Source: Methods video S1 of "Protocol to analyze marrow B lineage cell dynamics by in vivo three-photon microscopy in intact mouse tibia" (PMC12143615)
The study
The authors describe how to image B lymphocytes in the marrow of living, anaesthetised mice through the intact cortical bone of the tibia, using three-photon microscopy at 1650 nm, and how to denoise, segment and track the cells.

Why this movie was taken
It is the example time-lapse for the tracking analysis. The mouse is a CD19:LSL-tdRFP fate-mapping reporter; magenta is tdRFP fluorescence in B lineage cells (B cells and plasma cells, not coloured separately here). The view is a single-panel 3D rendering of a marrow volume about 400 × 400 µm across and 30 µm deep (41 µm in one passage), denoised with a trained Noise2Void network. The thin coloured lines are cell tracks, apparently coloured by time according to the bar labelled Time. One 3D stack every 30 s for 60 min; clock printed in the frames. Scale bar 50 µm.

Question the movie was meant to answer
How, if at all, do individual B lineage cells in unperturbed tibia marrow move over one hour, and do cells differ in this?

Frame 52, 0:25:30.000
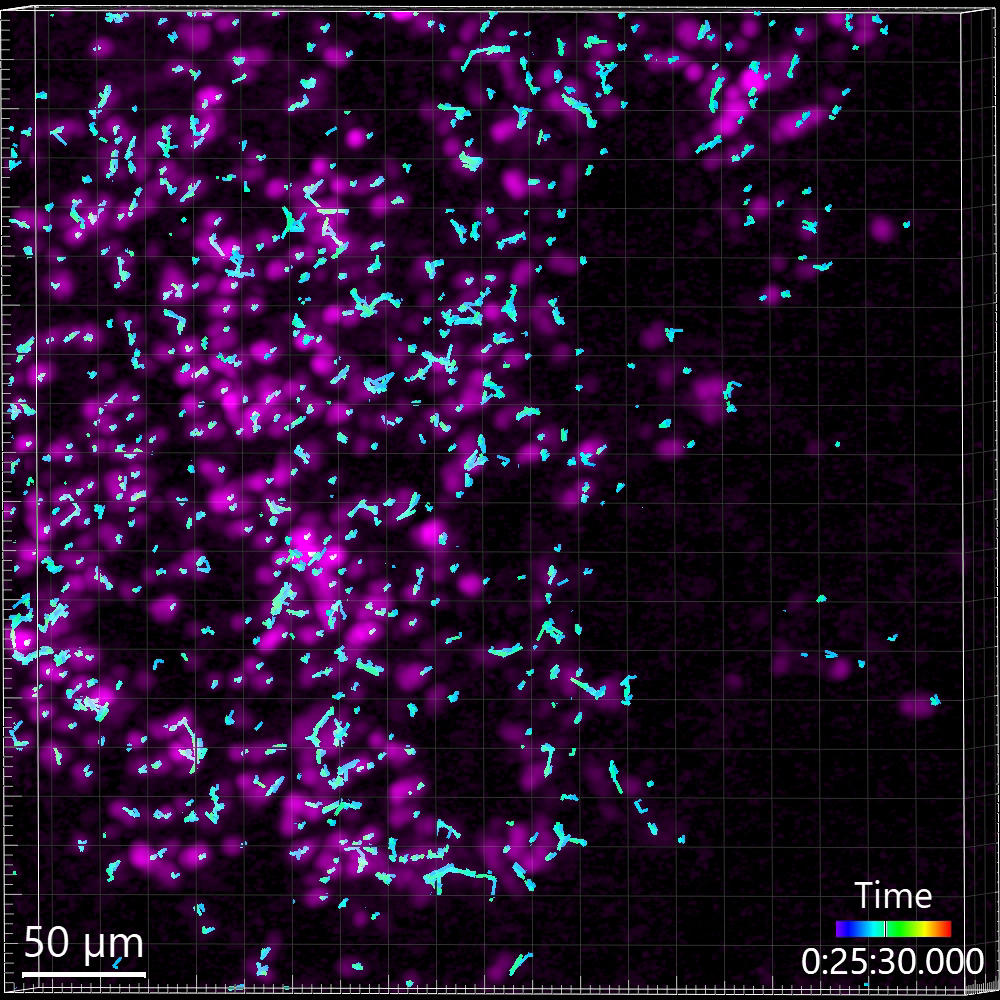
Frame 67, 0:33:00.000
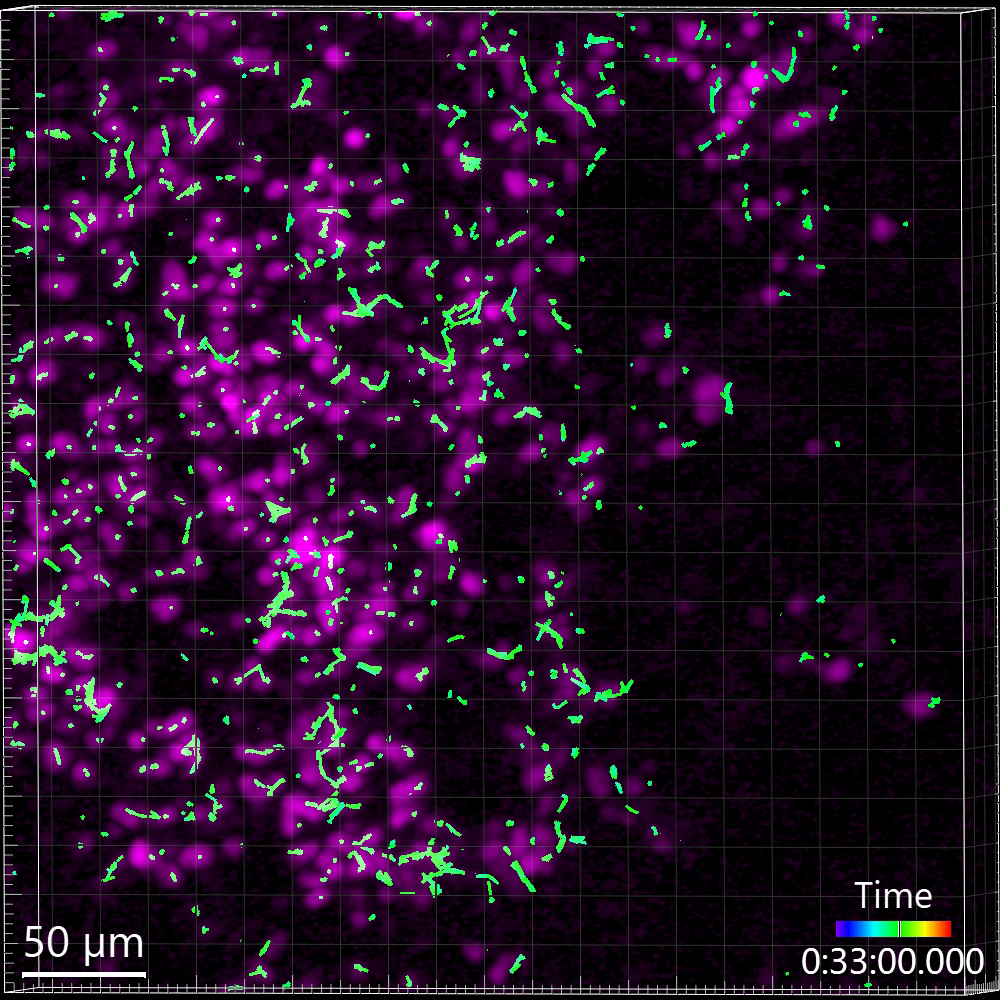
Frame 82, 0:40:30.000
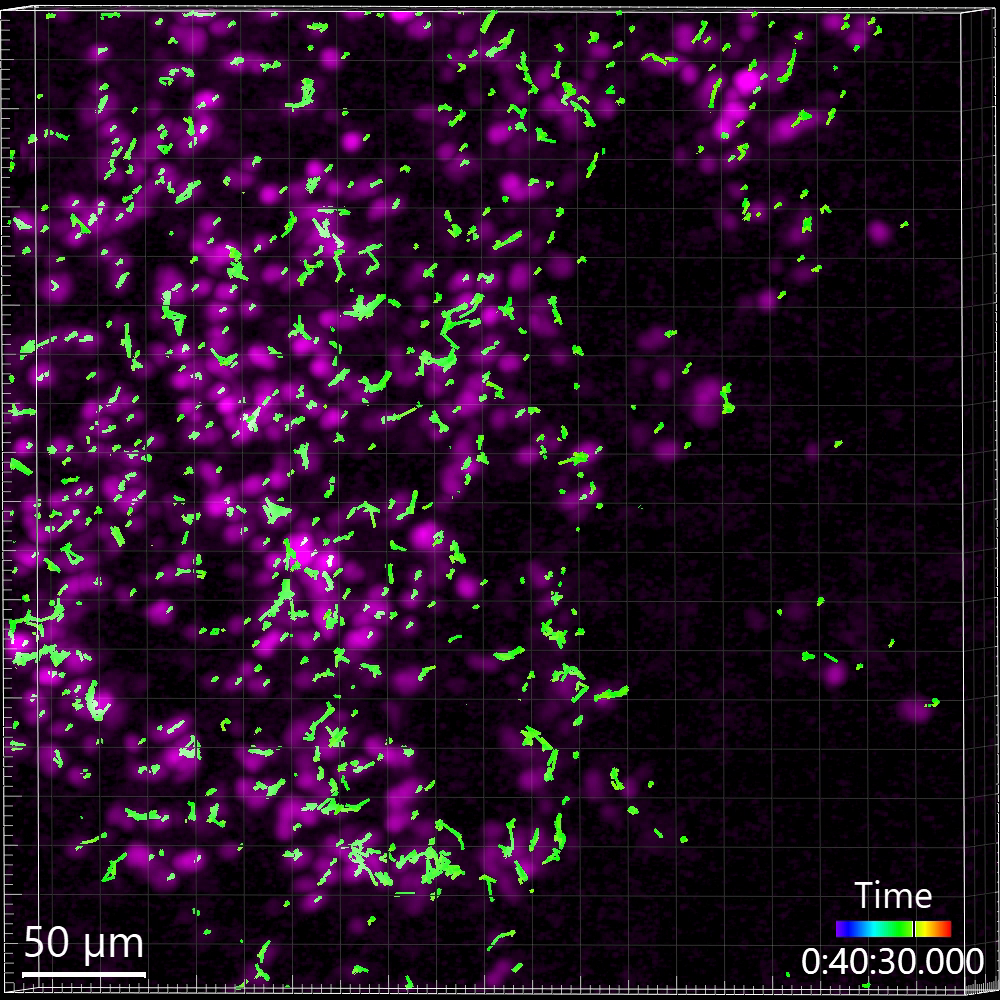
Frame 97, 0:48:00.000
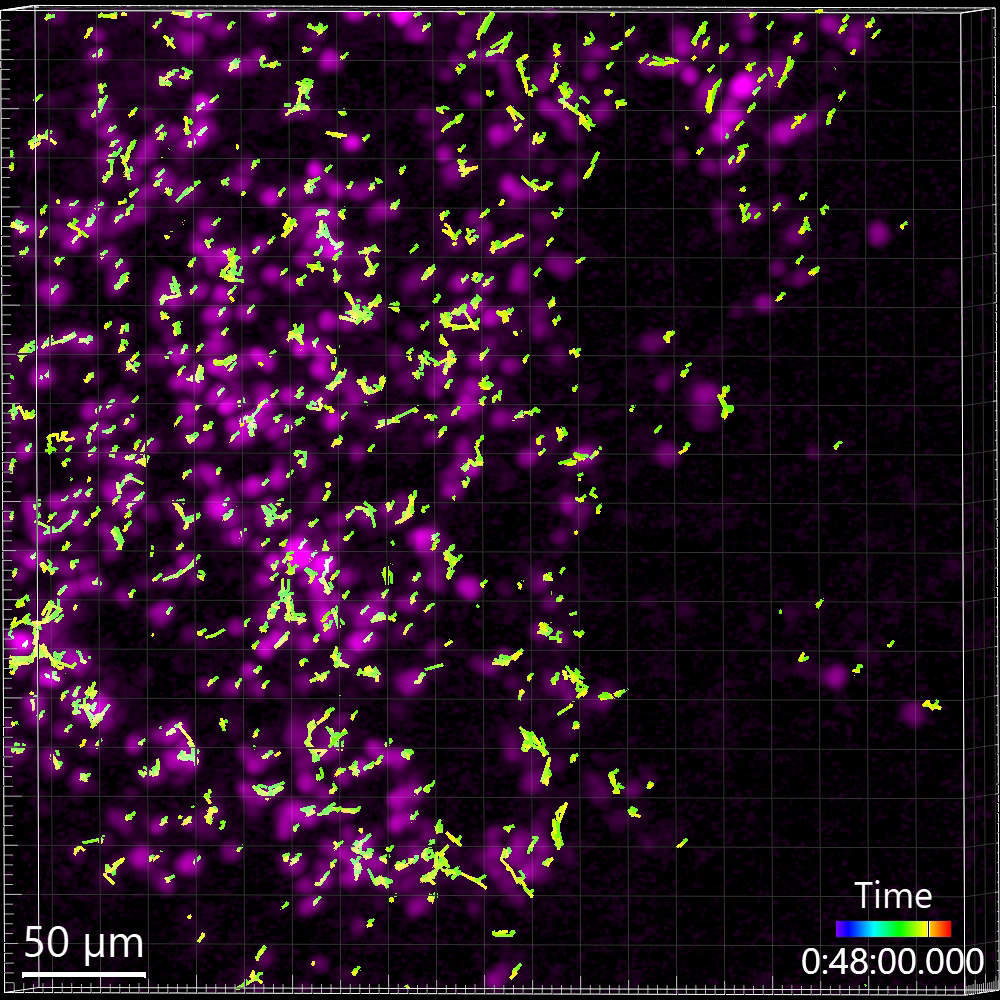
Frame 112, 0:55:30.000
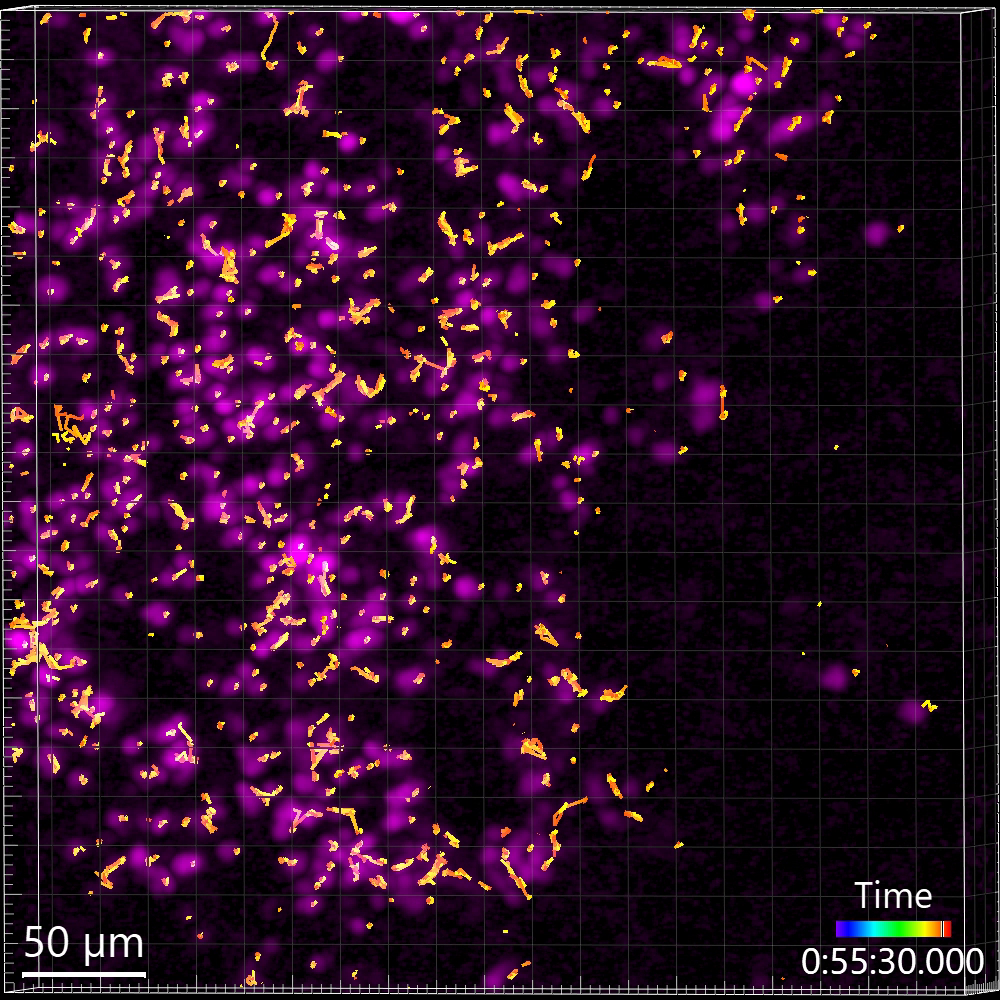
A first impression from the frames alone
One cell shows a full visit: abrupt arrival, crawling, pause, abrupt loss. Frames and notes: the cell is absent at 32:30, bright at 33:00, moves about 12 µm along a curve in six minutes, stays nearly still for several minutes, then vanishes between 47:00 and 47:30. Established: intravascular lymphocytes and monocytes arrest, crawl and detach in other vascular beds. Inference: the roughly 14 min sequence fits adhesion and patrolling inside a marrow sinusoid better than tissue crawling, because both entry and exit are faster than its own crawling speed. It is a single cell, so this is a lead only.

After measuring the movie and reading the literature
One marrow B cell briefly enters the view
One fluorescent B lineage cell appeared suddenly, crept about 12 µm and later vanished, but a jump of the whole picture interrupts its visit, and the movie cannot show whether it was inside a blood vessel or only moved in and out of the thin imaged slice.

The two deciding tests, depth of the cell and a vessel signal around it, cannot be run on this movie. What follows is one cell, and its cause is untested.

A small B lineage cell does appear in a sparse area below the crowded region. At 32:30 its place is at background; at 33:00 a cell of full brightness is there, without movement of the picture. Among 15 abrupt onsets found by one rule, only this one both rises from clean background and lasts. Over 6.5 min it creeps 12.1 µm net, with steps up to 3.7 µm per 30 s. At 47:30 a cell at nearly the same place is gone, and equal masking shows that it is not merely covered by its track line.

The middle is less clean than the first reader saw. At 40:00 the whole field jumps about 2 µm, the largest disturbance in the movie, and does not match well even after sideways realignment. The cell nearly disappears in that frame, is dim in the next, and at 41:00 a bright cell sits about 5.6 µm from the expected place. It may be the same cell or another; the authors' tracking permits gaps and manual merging. The 'still' phase is the part after the jump.

Motion matters for losses. Of eight lasting bright cells that vanished abruptly, five did so exactly at the two largest field jumps. This cell's loss comes one frame before the third disturbance, when unusually many cells faded (19 of 346), although no sideways shift was measurable and the nearby strip dimmed little on median.

The case for a blood-borne cell was that entry and exit outran its crawling. In a projection of a slab about 30 µm thick, a cell crossing the face can switch on after some 4-5 µm of travel in depth, only slightly beyond its largest sideways step and within speeds in Figure 6D (inference). That removes the argument but does not prove the alternative: the clean onset remains unexplained, and an attempt to read depth from the drawn tracks failed. No vessel is labelled, and darkness means only few tdRFP cells.

The paper pools tracks and describes no visits; it names muscle contraction and sinking as causes of depth shift. The nearest opened work filmed the same reporter with labelled vessels; brief sinusoidal residence of immature B cells is known from antibody labelling. I judge a cell crossing the slab face most likely (about 0.55). Raw slices and the THG channel around frames 66-67, 80-83 and 95-98 would decide.

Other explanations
(1) Intravascular arrival, crawling and detachment, about 0.2. For: clean onset in a dark area without field motion (1 of 15 such); full loss; sinusoidal B cells are known. Against: no vessel, plasma or flow signal; dark means only few tdRFP cells; only 3 strict single-frame blobs in the movie, two of them in frame 23, although a 30 s interval would miss fast flow; the exit coincides with raised losses.
(2) Two cells, frames 67-80 and 83-95, about 0.3 (combinable with any cause). For: near-absence at f81 and a 5.6 µm offset at f83. Against: dim signal at the expected place at f82; continuous drawn overlay.
(3) Final loss mainly due to depth shift of the tissue, about 0.3 (combinable). For: 19 of 346 losses at f96, shifts at f97-98, and 5 of 8 comparable losses on jumps. Against: no xy shift at f95-96; bottom-strip median 0.93; the cell does not return.
(4) Denoising or rendering artefact, below 0.05: a cell-sized blob follows a plausible path for many frames.

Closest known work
Nearest opened: PMC5735140 (passages): CD19:tdRFP B cells with Qdot-labelled vessels in femur, calvarium and tibia, 45 min at 30 s; same reporter and timing, with the vessel label missing here; directed motility reported, no such visit in the passages read.
PMC11466647 (passages): same group and method; mean velocity about 3.8 µm/min, cites marrow B cells moving up to 40 µm in 10 min; blood flow seen by THG in other mice.
PMC2823786 (passages): immature B cells held briefly in marrow sinusoids, by intravenous anti-CD19 and flow cytometry; not single-cell dynamics.
PMC4537204 (passages): the same labelling plus two-photon imaging of parenchymal B cell motility with dextran-labelled vessels.
PMC8485030 and PMC5821889 (search abstracts only): intravascular crawling of monocytes and T cells elsewhere.
Left as new: only this one unexplained, clean onset; no new behaviour is established.

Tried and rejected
Overlay hiding the cell at the final loss: rejected with a common mask. Field motion causing the onset at f67: rejected. Collective dimming of the bottom strip at f96: a first measure gave a median ratio of 0.64, but with a lower threshold and the cell excluded it was 0.93, so weak. My earlier statement that equally abrupt events are common in crowded tissue is narrowed: 6 of 15 onsets lie above median crowd density, but they start from raised levels (43-50) and may be neighbours moving; losses are mostly in sparse places, where the rule finds them more easily. Depth from the offset between track marks and blobs: tried on 53 pairings and failed, because the pairing was unreliable (residual about 14 px) and only one pair lay near the cell; it gives no depth for or against. The census is strict and limited by overlay and by 30 s sampling.

